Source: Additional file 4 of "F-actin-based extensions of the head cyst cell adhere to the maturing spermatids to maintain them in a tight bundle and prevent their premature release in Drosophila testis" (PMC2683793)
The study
The authors examine the last stages of sperm maturation in the Drosophila testis, when the 64 spermatids of a cyst lie with their heads at a somatic head cyst cell. They use stained tissue, drugs, mutants and live imaging.

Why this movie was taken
It is the drug-treated counterpart of a movie of an untreated testis in buffer (Additional file 2). An isolated, otherwise wild-type testis carrying sneaky-GFP, which marks acrosomes (at the sperm heads), was kept for 30 min in phosphate buffered saline with 5 μM vinblastine, which depolymerises microtubules, before imaging. Single panel, GFP shown in grey, laser scanning confocal, 60× oil objective. Ten frames, printed clock 0 to 27 min (about 3 min apart). No scale bar. White arrows mark compacted acrosome bundles; the caption also mentions red arrows for acrosomes of elongating spermatids, but none are visible in the first and last frames.

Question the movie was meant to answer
With microtubules disrupted, how do the acrosomes, singly and in bundles, move or stay in place over time?

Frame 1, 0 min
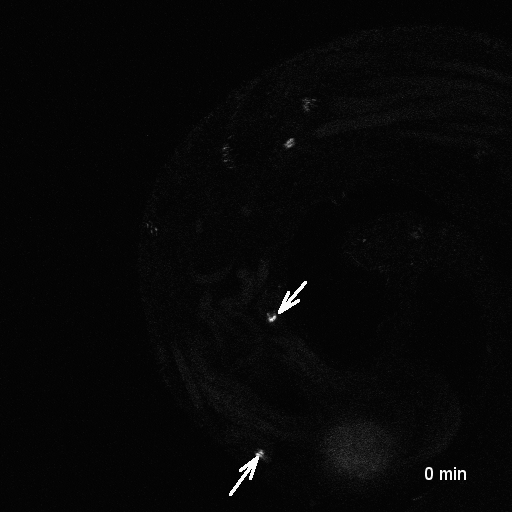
Each Drosophila spermatid cyst holds 64 sister cells inside two somatic cells, with the head cyst cell enclosing their front ends. As spermatids mature, their loosely ranked heads draw into a tight bundle lodged in that cell, and they must stay there until individualization and tail coiling are finished and sperm are released. Sneaky-GFP sits in the acrosome, so each cluster of signal reports how one cyst's heads are packed; the head cyst cell itself is unlabelled.

After 30 min in vinblastine, several cysts in this curved testis still keep their heads grouped. The two arrowed bundles are compact, the inner one forming a small cup, and another tight cluster lies further along the tube. Near the outer wall, other cysts show separate, streak-like acrosomes in looser ranks, probably because they are younger, though a tilted bundle could look similar. Faint stripes along the tube are probably sperm tail bundles. Wavy and curled pale bands beside the inner bundle could be folded or coiling tails, since mature cysts coil their tails at the testis base (PMC8689351), but no tail marker confirms it.

The experiment asks whether dynamic microtubules, in cyst cells or spermatids, are needed to move or hold these heads. Stable axonemal microtubules probably resist the drug. Because treatment preceded imaging, this is no untreated baseline, and one frame cannot reveal motion; microtubule loss is also not shown directly.

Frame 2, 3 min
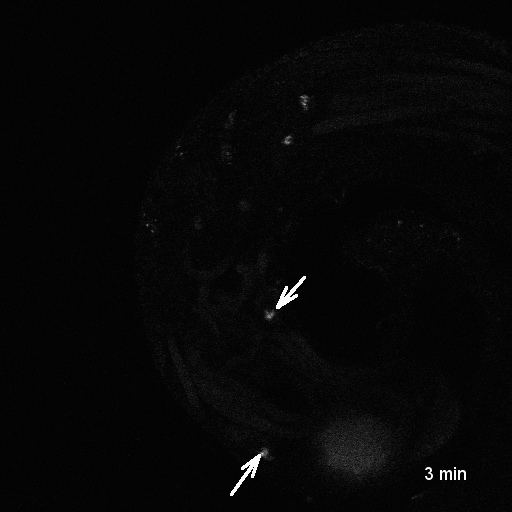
Both arrowed cysts keep their heads gathered in one compact bundle over these 3 minutes, so whatever holds the acrosomes together has not failed at this point in vinblastine. The inner bundle travels only slightly, about as far and in the same direction as its surroundings, which suggests the whole testis is shifting. The outer bundle moves a short way in a different direction from the neighbouring tissue. That could be movement of its cyst or local deformation of the wall; the muscular testis sheath can contract, but one step cannot separate these.

The inner cup looks dimmer and less crisp, while extra acrosome groups appear near the outer wall. The optical section has probably moved to a slightly different depth, so neither change shows bundles loosening or new heads arriving. The upper cluster of separate acrosomes looks narrower, but tilting could produce that as easily as packing. Sustained, directed movement is not yet evident.

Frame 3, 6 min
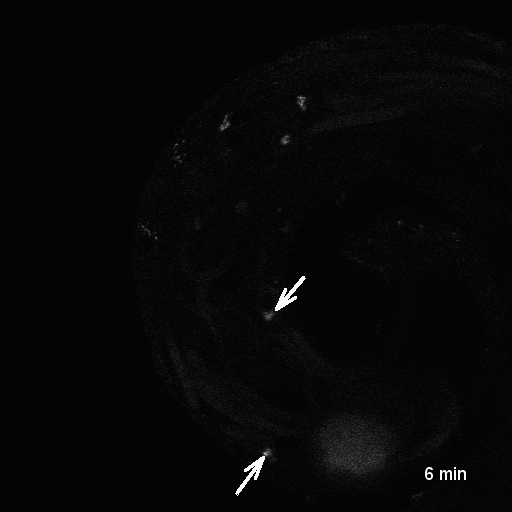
The arrowed cysts still keep their sperm heads packed about 36 minutes after vinblastine was added, with neither bundle splaying or shedding acrosomes. Both change place only slightly. The inner bundle barely shifts, while the outer one creeps along the wall by about a third of a bundle width.

Head groups elsewhere also move, in directions that roughly follow the curve of the tube: upper groups go one way, and a loose cyst at the outer wall slides along it by most of a bundle width. This favours slow bending or passive creep of the testis contents, perhaps through sheath contraction. It does not explain the outer bundle fully, because the stripe and tissue just behind that bundle hardly move, as they had moved the opposite way in the previous interval. Local stretching of the wall, or some movement of that cyst on its own, both remain possible.

Near the wall, separate acrosomes in looser cysts become clearer and one faint group brightens, while a neighbouring rank fades from view, most likely because the focal plane shifted. So far, holding a compact bundle does not visibly fail under the drug.

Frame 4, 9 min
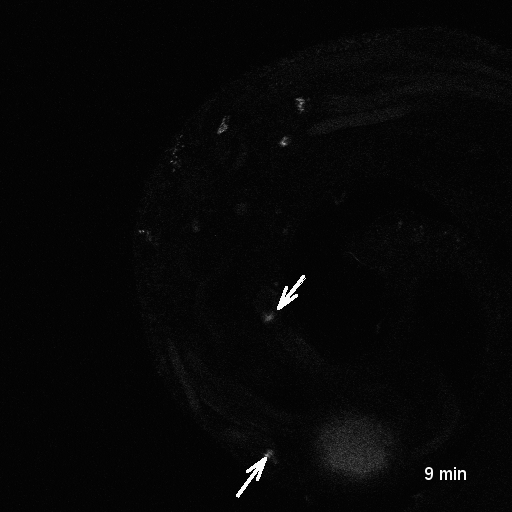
The arrowed cysts still hold their sperm heads together about 39 minutes into vinblastine, each moving only a small step with no acrosome separating. The inner bundle scarcely moves and the outer one creeps a little further along the wall.

The loose cysts at the outer wall travel clearly farther, around two to four times the step of the compact bundles, and the faint stripe along the wall slides with them. Heads and tail-like stripes deeper in the tube take small steps. Simple drift of the whole field would carry everything equally, so slow bending or sliding of the testis contents, strongest at the outer wall, fits better. Independent transport by each cyst is less likely because neighbours move in related directions. Sheath muscle could supply the force, since its actomyosin contraction does not directly require dynamic microtubules, but the muscle is not visible here.

Loose groups near the outer wall show a changed pattern of acrosomes, and the inner bundle's outline varies slightly. Tilt or focus probably explains both, so neither demonstrates packing or loosening.

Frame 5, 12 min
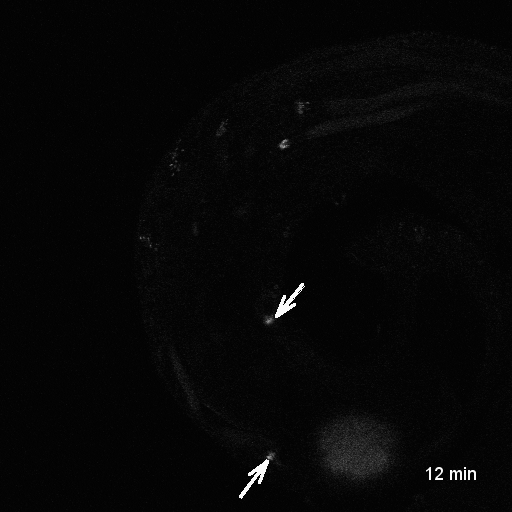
The arrowed cysts continue to hold their sperm heads in compact bundles about 42 minutes into vinblastine, and neither bundle advances far or sheds an acrosome. Each takes another small step, about a third of its own width, as does the unmarked compact bundle further along the tube, which keeps roughly its position relative to the stripe beside it. If that stripe is its tail bundle, head and tail are moving together rather than the head being pulled within the cyst.

Loose acrosome groups along the outer wall slide further around the curve than the arrowed bundles, and the upper testis wall draws inward. The broad hazy structure now shifts almost as far as the inner bundle, so part of this step may be drift of the preparation. The larger movement at the wall still points to slow deformation or sliding of testis contents, although cyst movement independent of microtubules is not excluded.

The inner bundle looks rounder and crisper, but one loose group dims, the wide pale bands between the inner bundle and the outer wall nearly disappear, and stripes near the upper heads strengthen. A change in the depth or tilt of the section probably explains these changes, so further compaction is not established.

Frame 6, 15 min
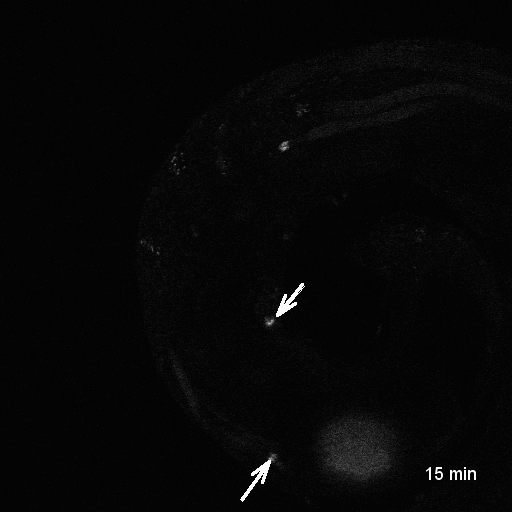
About 45 minutes into vinblastine, the arrowed cysts still hold their sperm heads together. The inner bundle again shows a cup- or V-shaped profile. Because it was a cup at the start and rounder at 12 min, the change is reversible and fits tilt or focus better than progressive compaction or loosening.

Both bundles and the unmarked compact one take another short step, while loose acrosome groups at the outer wall move about one and a half to two times as far around the curve, and the upper wall again draws inward. Shared movement of tight and loose cysts, largest at the wall, points to slow creep of the testis contents rather than each cyst hauling its heads. Some loose groups fade and another appears, probably as the focal plane shifts.

Cohesion persisting this long suggests that dynamic microtubules are not continuously needed to hold a finished bundle. Actin in the head cyst cell is a good candidate: in other live imaging, a myosin-dependent actin basket keeps the heads bundled, and cutting it lets the bundle shear (PMC8689351). Neither actin nor adhesion is labelled here, and drug-resistant microtubules remain possible.

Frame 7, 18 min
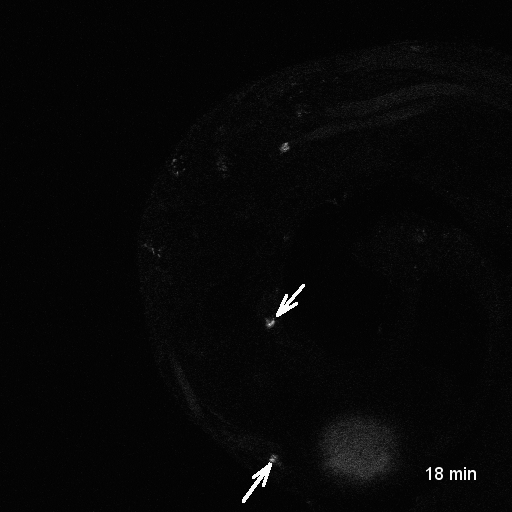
The arrowed cysts keep their sperm heads bundled about 48 minutes into vinblastine, and this interval brings little change. Both bundles and the unmarked compact one take a short step of similar size and direction, while the loose acrosome groups at the outer wall slide about as far or slightly farther. Tight and loose cysts moving together still fits slow creep of the testis contents, and no bundle shows a path of its own.

The inner bundle keeps its cup- or V-shaped profile, so its heads hold the same arrangement across these two frames. The outer bundle separates into a few bright points without spreading, which probably reflects sharper focus on clustered acrosomes rather than loosening. The faint stripe along the wall leads toward this bundle and could be its tail bundle; if so, the cyst still lies extended along the tube, with no sign of its tails coiling or its heads being pulled back.

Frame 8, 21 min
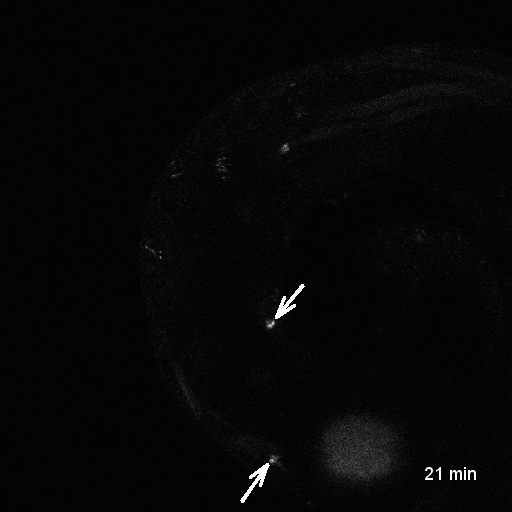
About 51 minutes into vinblastine, the arrowed cysts still hold their sperm heads together and have almost stopped changing place. The inner bundle keeps its V-shaped profile for a third frame, and the outer one remains a small cluster of bright points. The unmarked compact bundle is also nearly stationary at the end of its stripe, so its heads are not visibly being pulled along the cyst.

The clearest difference is in a younger-looking cyst a little inward from the outer wall, whose acrosomes now resolve as a rank of short, parallel streaks. These heads are probably aligned but not yet gathered. A similar rank stood there at 0 min, slightly displaced by the shared creep, before it blurred and faded. This is therefore most likely the same cyst returning to focus, rather than new alignment.

The loose cyst at the outer wall still slides about twice as far as the compact bundles, while its row of acrosomes keeps a recognisable order. Its heads are being carried together, in keeping with creep of the testis contents.

A faint extension lies on the far side of the outer bundle from the wall stripe, as it has since the start, so the stripe's identity as that cyst's tail bundle is uncertain.

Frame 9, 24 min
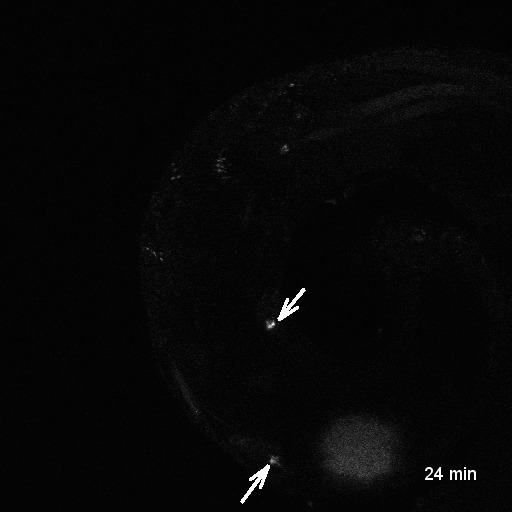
About 54 minutes into vinblastine, the arrowed cysts still hold their sperm heads together and have hardly changed place for a second interval. The inner bundle keeps its V-shaped profile, and the outer one blurs slightly without shedding acrosomes. The unmarked bundle also stays put beside its stripe but dims, as does part of the stripe, so a small focus change explains this better than loss of heads.

The younger-looking cyst keeps its acrosomes as a rank of short streaks, with no visible gathering into a bundle. Three minutes is too short to say that vinblastine blocks this step.

The loose cyst at the outer wall has not stopped: its row of acrosomes slides on at roughly its previous pace, several times the step of the inner bundle, without changing order. The creep has therefore run down in the compact cysts but not yet at the wall, perhaps because the wall is still settling or its sheath relaxing. Holding heads in place clearly persists; this drug-treated testis alone cannot show whether microtubules normally drive additional movement.

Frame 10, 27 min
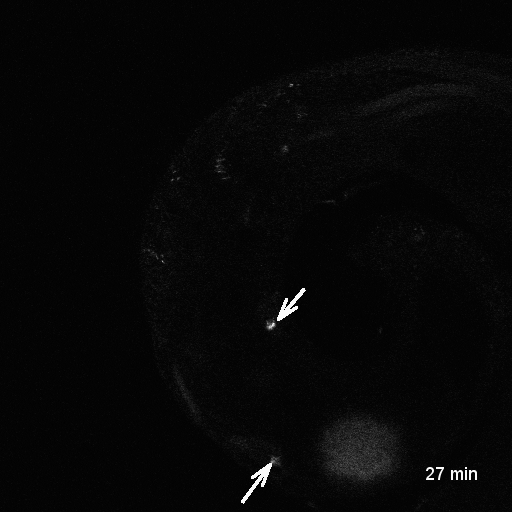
About 57 minutes into vinblastine, the arrowed cysts end the movie with their sperm heads still bundled and almost in place. The inner bundle keeps its V-shaped profile. The outer one dims and looks slightly ragged, but no acrosome leaves it. The unmarked bundle and its stripe also fade further while a few loose acrosomes near the upper wall sharpen, so a continuing focus change explains this better than heads dispersing.

The younger-looking cyst still shows its rank of separate streaks, without visible gathering. Compact bundles have now been nearly still for three intervals, but the loose cyst at the outer wall takes another step like its last two, still as an intact row. Movement is therefore ending unevenly across the testis.

Over 27 minutes, finished bundles held together, so their cohesion probably does not need dynamic microtubules. Most movement was graded and shared between neighbours; only the outer bundle's early advance against the tissue behind it stands apart. Actin or adhesion in the head cyst cell remains a candidate for holding. This movie alone cannot show whether the drug suppressed bundle movement or gathering, and microtubule loss was not shown here.

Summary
Each Drosophila cyst matures 64 spermatids together, with the somatic head cyst cell holding their heads in a tight bundle until sperm are ready for release. Sneaky-GFP marks the acrosomes, so it reports how the heads are packed, but not the cyst cell holding them.

From 0 to 27 min, about 30 to 57 min into vinblastine, both arrowed bundles and an unmarked compact one stayed together. Between 0 and 6 min the inner arrowed bundle and the unmarked one shifted slightly one way. The inner bundle then reversed along the tube, ending less than one bundle width from its start, while the unmarked one turned toward the inner curve. The outer arrowed bundle crept about one and a half bundle widths along the wall, in the first 6 min against the movement of the tissue behind it. A loose, probably younger, cyst at the outer wall slid about two bundle widths from 6 to 27 min, twice as far as the inner bundle. Compact bundles were nearly still from 21 to 27 min, but this loose cyst kept sliding. The upper wall drew inward from 6 min on. This graded movement fits slow deformation or settling of the testis, with or without its sheath. Wide pale bands faded by 12 min and several head groups left or entered view, so the section also changed depth or tilt, which could account for part of the wall's retreat.

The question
With vinblastine present, finished acrosome bundles kept their cohesion and approximate place. All frames from 0 to 27 min show the arrowed bundles compact. Most shifts were shared with neighbours; the outer bundle's early advance is the one path not explained that way. Single acrosomes are mostly lost to focal changes, but the row in the loose wall cyst stayed recognisable, especially from 15 to 27 min, and moved as a unit. No loose group visibly gathered.

In the untreated movie (Additional file 2), loose cysts also slid in groups for about 30 min and then nearly stopped, while the arrowed compact bundle changed outline but stayed close to its place after the first interval. The two testes therefore behave broadly alike, and no clear effect of the drug on movement stands out. With one testis each, in different orientations and without a scale bar, rates cannot be compared.

The movie answers partly: clearly for bundle cohesion, weakly for movement and for single acrosomes. It suggests that dynamic microtubules are not continuously needed for holding, but microtubule loss was not verified.

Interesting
1. The loose cyst at the outer wall moved farther than the compact bundles and was still sliding when they had almost stopped. Mature heads may be anchored more firmly, or the wall may simply deform more. The difference is clear, its cause uncertain. Label the sheath and cyst cells, image in three dimensions, and compare cysts at equal depth with and without blocking muscle contraction.

2. The inner bundle showed a cup or V at 0 min and again from 15 min. Its heads may surround a part of the head cyst cell that lacks acrosomes. Confidence is low, because tilt could create this shape. Image stacks with a cyst-cell membrane marker and F-actin would test it.

3. A loose cyst showed parallel, ladder-like acrosomes from 21 to 27 min, and a similar rank stood there at 0 min, displaced only as far as the shared creep would carry it. It is probably the same cyst, with heads that stay aligned without gathering over this time. The rank is clear, its stage is not. Nuclear and stage markers, with hours of tracking in untreated and vinblastine-treated testes, would show whether it tightens.

